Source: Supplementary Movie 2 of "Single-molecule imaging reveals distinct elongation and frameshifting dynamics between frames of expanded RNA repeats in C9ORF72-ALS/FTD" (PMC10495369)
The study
The authors use single-molecule imaging in living human cells to study how the expanded GGGGCC repeat RNA of C9ORF72 (ALS/FTD) is translated without an AUG start codon into dipeptide repeat proteins in different reading frames.

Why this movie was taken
It compares two reporters in U-2 OS cells, transiently transfected. Both carry 70 repeats with SunTag in the GA (glycine-alanine) frame. Left panel (GA): normal upstream sequence, with a CUG codon 24 nucleotides before the repeats, in frame with GA. Right panel (GA(CGG)): that codon changed to CGG. Red: single reporter RNAs, labelled by MS2 coat protein and tethered to the plasma membrane so they can be followed. Green (ST): SunTag peptide bound by scFv-sfGFP; a bright green spot on an RNA marks a translation site, while dim green spots off RNA can be finished proteins. TIRF imaging, selected parts of cells. Green was taken every 5 s, red every 15 s. The printed clock runs 00:00 to 15:00 (min:s), though the legend says 5 min. Scale bar 5 µm.

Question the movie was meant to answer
Does changing the CUG codon affect how much of the time single RNAs are translated in the GA frame, and if so, how?

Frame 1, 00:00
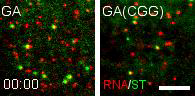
Ribosomes here are reading single reporter RNAs held at the plasma membrane of U-2 OS cells. The expanded GGGGCC RNA has no AUG in the GA frame, so scanning ribosomes are thought to start mainly at the near-cognate CUG 24 nucleotides upstream, where initiator tRNA tolerates one mismatch. CGG mismatches at two positions and should be a much poorer start. As GA-frame SunTag peptides emerge, scFv-sfGFP binds them; several epitopes, and often several ribosomes, concentrate signal on one RNA. The comparison asks whether losing CUG makes translating periods rarer, shorter or weaker, or abolishes them.

At time zero, most RNAs in both cells carry no detectable SunTag, so they are silent in this frame or below detection. In the GA cell, roughly half a dozen or more bright SunTag spots lie on or beside RNAs, consistent with active translation sites; a few have no clear RNA partner and could be released protein or sites whose RNA is dim. The GA(CGG) cell has only about three clear RNA-associated spots, among fewer visible RNAs, so GA-frame synthesis is not abolished, probably through inefficient alternative initiation or frameshifting. One snapshot cannot separate how often RNAs switch on from how long they stay on.

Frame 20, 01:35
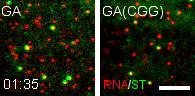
Most active RNAs in both cells keep their nascent SunTag for the whole 95 s, as expected if translating periods last minutes and ribosomes stay loaded. In the GA cell about six bright sites persist. Three others disappear. Upper left, one goes from full signal to none in a single 5 s step at 00:50 while its RNA stays, which fits release of the last chains; a second, without clear RNA, is gone by 01:20. The third, beside an RNA, loses about a third of its signal before vanishing at 01:35, closer to what run-off of several ribosomes would give, although a complex slowly leaving the TIRF layer would look the same.

In the GA(CGG) cell, all three original sites remain. A previously silent RNA low in the field gains full SunTag signal in one step between 01:05 and 01:10 and still holds it at 01:35. Nascent chains would normally build up as ribosomes move through the epitopes, so this sudden brightness fits an arriving finished protein or a focus change at least as well as a new start. It therefore does not yet show how CGG changes activity. The dim off-RNA spot stays nearly still until it fades by 01:35, so immobility alone does not identify a translation site.

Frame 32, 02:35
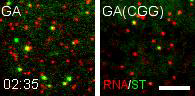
Translation in the GA frame probably starts on a silent RNA low in the GA cell. Its SunTag is absent at 01:35, faint from about 01:45 and still strengthening at 02:35, the slow build-up expected as ribosomes move through the epitopes and more load behind them. Its RNA also brightens, so some approach toward the membrane may add to the rise. The other six or so bright sites persist. A full-strength SunTag spot appears without a visible RNA in one 5 s step at 02:15 and stays; this sudden brightness, unlike the build-up, suggests finished, perhaps clustered, protein or a complex entering the TIRF layer.

In the GA(CGG) cell, two of the four SunTag-bearing RNAs go dark. Both lower sites lose signal between 01:35 and 01:45, each in a single step, while their RNAs remain visible to 02:35 and the two upper sites stay lit. Detachment of the RNAs or a general loss of focus is therefore unlikely. The site lit since the start fits release of the last one or few nascent chains with no replacement. The other was lit for only about 30 s and came and went in single steps, so it could be a very short active period but fits a passing SunTag protein as well.

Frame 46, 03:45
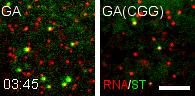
Ribosomes keep accumulating nascent chains on the RNA low in the GA cell that began to gain SunTag at about 01:45: its signal climbs until it approaches the brightness of the established sites at 03:45. A rise spread over about two minutes fits new initiation and slow passage through the epitopes, not one protein landing on the RNA. The cell's main RNA-associated sites persist. Near its right side, an RNA with weak, fluctuating signal becomes clearly brighter after 03:20 and stays so at 03:45 while its RNA signal stays about level, so more ribosomes probably loaded there after a lull.

The bright SunTag spot without RNA vanishes in one step between 03:30 and 03:35, after 80 s, while the translation site beside it stays lit. This supports a finished protein or cluster that lingered near the membrane and then left.

In the GA(CGG) cell, the two remaining sites persist, so some RNAs without CUG hold GA-frame signal for over three and a half minutes. No clear new site switches on, and the two that lost signal stay silent. CGG therefore does not make every active period short, and two sites cannot show more.

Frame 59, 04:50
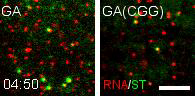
Translation in the GA frame now ends on one of the brightest sites in the GA cell, so an intact CUG does not keep an RNA active indefinitely. The site left of centre goes from full SunTag at 04:05 to almost none at 04:10 and stays silent to 04:50, while its RNA remains equally bright, so loss of the tether or focus is unlikely. Several ribosomes spread along the RNA would finish one after another and dim it in steps. Loss within 5 s instead suggests that the last one or few chains left together, or that RNA cleavage carried the nascent chains away and left the tethered MS2 end.

The RNA near the right side, which brightened earlier, falls back to about its former weak level, as expected if ribosomes run off faster than new ones load. The lowest site, which started at about 01:45, reaches the brightness of the main sites. The upper-left SunTag spot vanishes between 04:30 and 04:40. A spot without clear RNA appears at full strength near the right edge at 03:50, then dims by 04:50, probably lingering protein.

In the GA(CGG) cell, both sites persist and no clear new one starts. They have outlasted this CUG site, so losing CUG does not make every active period short.

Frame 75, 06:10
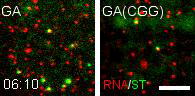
Translation in the GA frame holds steady in both cells: the main RNA-associated sites stay lit and no silent RNA clearly switches on. In GA(CGG), the same two RNAs have now kept SunTag for over six minutes since the start. Without CUG, rare initiation events may be followed by repeated reloading, but a few ribosomes moving slowly or stalled on the repeats could also hold signal this long. Steady brightness cannot separate these.

In the GA cell, the RNA that lost its signal before 04:20 remains visible and silent for almost two more minutes, which fits a real pause or end rather than a flicker. The weak right-side site fluctuates without recovering its earlier brightness. A SunTag spot near the right edge, faint at 04:50, is clear by 05:05 and then persists without an obvious RNA, so it may be lingering protein.

Diffuse scFv-sfGFP signal builds near the upper GA(CGG) site from about 05:45, probably cytoplasm coming closer to the coverslip; it is not new translation.

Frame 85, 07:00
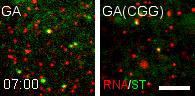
Translation in the GA frame ends on another RNA in the GA cell. The lowest site keeps full SunTag to 06:50 and loses it by 06:55, in one step, while its RNA stays equally bright, consistent with its last chains leaving together without replacement; it had been active for about five minutes. The brightest SunTag spot also disappears in one step, between 06:35 and 06:40, but no clear RNA is left there, so a whole RNA-ribosome complex probably left the TIRF layer; this cannot be counted as ended translation. Its neighbouring site stays lit.

Near the right side, the outer of two neighbouring RNAs, only faintly lit before, gains SunTag over this interval until two clear spots stand side by side by 06:45. Its RNA does not brighten, so new ribosomes loading there explain the gradual rise better than movement toward the membrane. Near the top, another RNA loses most of its weak SunTag while staying bright itself, probably run-off. The off-RNA spot at the right edge is gone by 06:20, as expected for lingering protein.

In GA(CGG), the same two sites persist and no silent RNA switches on. CUG sites thus start and end while these two CGG sites last, arguing against a uniformly shorter active period.

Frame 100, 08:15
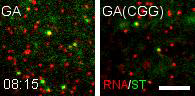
Translation in the GA frame restarts on the GA RNA that had just gone silent. At the lowest site, SunTag is absent until about 07:15, returns weakly by 07:25 and keeps strengthening to 08:15, while its RNA stays about equally bright. The silence lasted only about 25 s, and the slow rebuilding on a steady RNA fits new ribosomes entering the epitopes better than a focus change or one protein landing there. The same RNA can therefore translate in separate rounds. The outer right-side site also stays lit, and the inner one fluctuates around its usual weak level. Near the upper right edge, a SunTag spot appears suddenly at about 07:00 together with an RNA not clear before and then brightens, so an RNA already being translated may have entered the TIRF layer.

A SunTag spot without RNA appears mid-cell by 07:25, is brightest at 07:40 and gone by 08:15, shifting about a micrometre or more between frames. It is probably finished or clustered protein, since tethered sites stay nearly still.

In GA(CGG), the same two sites pass eight minutes, the lower one with only slight fluctuations. No silent RNA there clearly switches on, but far fewer RNAs are visible than in the GA cell, so few starts are expected.

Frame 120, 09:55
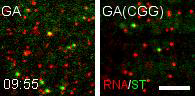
Translation in the GA frame intensifies on the lowest site of the GA cell. Its SunTag climbs from 08:15 to about full strength by 09:55 with its RNA steady, completing a rebuilding of about two and a half minutes. This matches the slow rise of its first active period and supports repeated rounds of initiation on one RNA. Near the top, an RNA that had nearly gone silent regains clear SunTag by 08:30 and keeps it. The two right-side sites stay lit with small fluctuations. Near the upper right edge, SunTag reaches its brightest by 09:25 and is lost in one step between 09:30 and 09:35, while RNA stays visible there; this fits the last chains leaving together, or nearby protein departing.

In GA(CGG), the same two sites approach ten minutes. The upper one drifts by roughly a micrometre after 08:50, with SunTag and RNA staying together, as expected if ribosomes hold nascent chains on a mobile tethered RNA. A silent RNA nearby drifts similarly without gaining SunTag, and no other clearly switches on. Long-lasting activity still fits, although stalled ribosomes remain possible.

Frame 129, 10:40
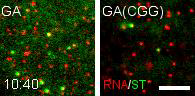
Translation in the GA frame continues on the main sites of both cells, with no clear ending. In the GA cell, the bright central site's SunTag sits slightly to one side of its RNA from 10:10 to 10:30, then overlaps it again at 10:40. A flexible RNA-ribosome complex, or movement between the less frequent RNA exposures, could explain this; it need not mean that protein was released. At 10:40, scFv-sfGFP background more than doubles across this whole cell within one 5 s step, and two SunTag spots appear without clear RNA partners. A change this fast and uniform is more likely a momentary focus or illumination change that lets deeper finished protein show than cytoplasm flowing in, and new initiation would not raise the whole background.

In GA(CGG), both long-lived sites persist past ten and a half minutes, the lower one dimmer at 10:40 but within its earlier range. Beside the upper site, a silent RNA moves about 0.7 µm into the diffuse scFv-sfGFP patch already there and overlaps it at 10:40. This could be a start of translation, but chance overlap is more likely until the signal persists and travels with the RNA.

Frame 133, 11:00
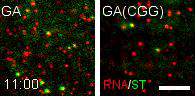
Translation in the GA frame continues on the main sites of both cells, with no clear start or end. In the GA cell, the raised scFv-sfGFP background has already fallen by 10:45, so it lasted a single exposure, as expected for a focus or illumination change rather than cytoplasm moving in. Of the two SunTag spots without RNA, one is gone by 10:45 and the other by 10:50, as expected for passing protein rather than ribosome-held chains. The central site's SunTag again sits a few tenths of a micrometre from its RNA but stays bright, so the earlier separation was not release.

In GA(CGG), both long-lived sites reach eleven minutes, and the lower one recovers from its dimming. The RNA that entered the diffuse patch gains no compact SunTag spot, and the patch fades around it by 11:00, favouring chance overlap. Farther right, one of two newly resolved RNAs shows faint possible SunTag at 11:00, too brief to call initiation.

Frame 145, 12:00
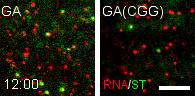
Translation in the GA frame probably begins on two RNAs in the GA cell. At upper left, an RNA that had stayed silent since 00:50 or longer shows faint SunTag from about 11:00 and a clear spot by 11:20, then weakens again toward 12:00 while its RNA remains visible. A gradual start on a visible RNA fits fresh initiation from CUG, perhaps by only one or two ribosomes at first. Near the top, a dim RNA without clear SunTag at 11:20 gains an overlapping spot in one step by 11:25 and keeps it to 12:00. That appearance is fast, so an arriving protein or a complex moving within the TIRF layer remains possible. The other main sites persist, and a SunTag spot without visible RNA at the upper right edge brightens.

In GA(CGG), both long-lived sites keep SunTag to twelve minutes. At the lower one, SunTag and RNA dim together between about 11:30 and 11:50, which points to movement in depth rather than loss of ribosomes. The upper one's RNA weakens toward 12:00 while its SunTag stays bright, so bleaching, loss of MS2 coat protein or RNA cleavage is possible there. The RNA beside the diffuse patch is clearly visible without SunTag by 11:50, confirming chance overlap. The faint SunTag farther right, seen at 11:00, does not last.

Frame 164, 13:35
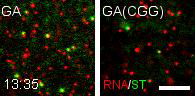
Translation in the GA frame strengthens and stops on several RNAs in the GA cell. At upper left, the RNA that began to gain SunTag at about 11:00 and dipped at 12:00 is clear again by 12:15 and climbs steadily to 13:35, as expected if new ribosomes keep adding nascent chains. The inner right-side site also brightens by 12:50 without its RNA doing so. The lowest site and the one near the top lose SunTag within seconds of each other, between 13:05 and 13:15, each in a single step, while other sites stay lit. RNAs are visible at or near both places at 13:35, so release of the last chains is likely. The lowest RNA has now ended a second active period, this one of about six minutes.

In GA(CGG), both long-lived sites persist past thirteen and a half minutes. RNA is clear again at the lower site by 12:15 and at the upper by about 13:20, so the upper site's RNA dimming was temporary, not bleaching, coat-protein loss or cleavage. Near the upper right, SunTag appears on or beside an RNA at about 12:45 and remains as a weak, fluctuating spot to 13:35. Lasting almost a minute next to the same RNA, it fits sparse translation by one or a few ribosomes better than passing protein.

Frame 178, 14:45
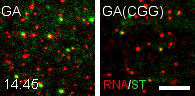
Translation in the GA frame may start again on one RNA in the GA cell, while the other main sites keep working. Near the top, SunTag is absent beside an RNA at 14:00, appears by 14:10 and persists to 14:45. New ribosomes starting at CUG could explain it, but it appears abruptly and stays more than half a micrometre from the clearest RNA, so arriving protein is about as likely. The upper-left site, active since about 11:20, is now among the brightest.

In GA(CGG), the same two sites last to 14:45. The upper one moves about a micrometre after 13:45, its SunTag and RNA travelling together out of the diffuse scFv-sfGFP patch, which fades. This strengthens the case that these nascent chains are held on the RNA, not chance overlap with cytoplasm. The lower site's SunTag nearly fades around 13:55 to 14:00 while its RNA is bright, then recovers by 14:20, perhaps a brief gap between ribosomes; its RNA dims in turn during the recovery, so movement in depth may contribute. The RNA near the upper right keeps its weak SunTag for two minutes in all, so a third CGG RNA is probably being translated sparsely. With so few RNAs, the movie cannot say whether starts are rarer than with CUG, and stalling remains possible.

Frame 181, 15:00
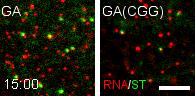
Translation in the GA frame appears to strengthen on a third RNA in the GA(CGG) cell as the movie ends. The RNA near the upper right has carried weak, fluctuating SunTag since about 12:45 and is brighter at 14:55 and 15:00 than a moment before. Alternative initiation or a frameshift could supply it; staying with one RNA for over two minutes argues against passing protein, although 5 to 10 s of brightening may be only a fluctuation. The two long-lived sites remain active to the end.

In the GA cell, the outer right-side site is clear at 14:50 and after, within its usual fluctuations. The offset spot near the top persists but dims, so its status stays uncertain.

Over fifteen minutes, losing CUG does not abolish GA-frame synthesis. About eight to ten RNAs are active at a time in the GA cell against two to four in GA(CGG), but roughly 46 RNAs are visible in the first and only about 16 in the second. That makes about a fifth against about a seventh of RNAs active, too small a difference in one cell of each type to separate rarer starts from shorter active periods. Stalled ribosomes could also prolong signal, so measuring frequency and duration needs many RNAs and cells.

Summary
Ribosomes translate tethered GGGGCC-repeat RNAs in the GA frame, probably starting mainly at the upstream CUG. Emerging SunTag peptides gather scFv-sfGFP on the RNA until they are released. In both cells most RNAs stay silent, and activity is confined to a minority.

In the GA cell, about eight to ten of some 46 visible RNAs are active at a time, and individual sites switch. The lowest RNA shows two full rounds: SunTag builds up over two to three minutes from 01:45, is lost in one 5 s step at 06:55, builds up again from about 07:25 and is lost in one step at 13:15, while its RNA stays. A bright site left of centre is lit from 00:00 to 04:05 and dark at 04:10 on a steady RNA. Two other RNAs gain signal gradually: the outer right-side one from about 06:00 and the upper-left one from about 11:00, with a dip at 12:00.

In GA(CGG), three of about 16 RNAs are active at the start. A fourth is lit for only about 30 s, possibly by passing protein, and two are dark by 01:45. The other two last all fifteen minutes apart from dimming, and the upper one moves together with its RNA. A third RNA, near the upper right, carries weak SunTag from about 12:45 to the end.

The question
The movie answers this only in part. Changing CUG to CGG does not abolish GA-frame translation. Active sites are fewer, two to four against about eight to ten, but so are visible RNAs. Per visible RNA, about 14–17% are active in GA(CGG) against 19–20% in GA. The direction agrees with the authors' legend, which reports a longer fraction of translation time with CUG, but one cell of each type cannot establish it.

How CGG acts is not resolved. Clear starts number about five in GA and one or two in GA(CGG), in proportion to the RNAs watched. Endings are similarly sparse, and the two long GA(CGG) periods are cut off by the movie's ends. They show that active periods are not uniformly short; they do not show that starts are rarer. Durations also depend on the printed clock being right.

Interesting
1. Two GA(CGG) RNAs hold SunTag for fifteen minutes. Starts may be followed by repeated reloading, or ribosomes may stall on the repeats. In the study's harringtonine movie of a GA elongation reporter, six to eight sites fall to none within about ten minutes of imaging, so one slow cohort of ribosomes would probably not last this long; reloading is more likely. That reporter is different and stably expressed, so I am moderately sure. Harringtonine on GA(CGG) itself would tell: reloaded sites should run off, stalled ones should linger.

2. Sites build up over minutes but mostly vanish within 5 s (lowest GA RNA at 06:55 and 13:15; left of centre at 04:10). Several ribosomes spread along an RNA should finish one by one and dim it in steps. One or a few ribosomes travelling together, or RNA cleavage that removes the nascent chains, could give a single step. The pattern is clear, but bright sites saturate the display, so early steps could be hidden. Unsaturated images calibrated to single SunTag proteins would count the chains lost.

3. Bright SunTag spots without visible RNA appear and vanish in single steps, one from 02:15 to 03:35 and one near the right edge from 03:50 to 06:20. They may be clustered GA protein or complexes with undetected RNA. I am unsure. Puromycin, a non-repeat SunTag control and calibrated brightness would help separate these.

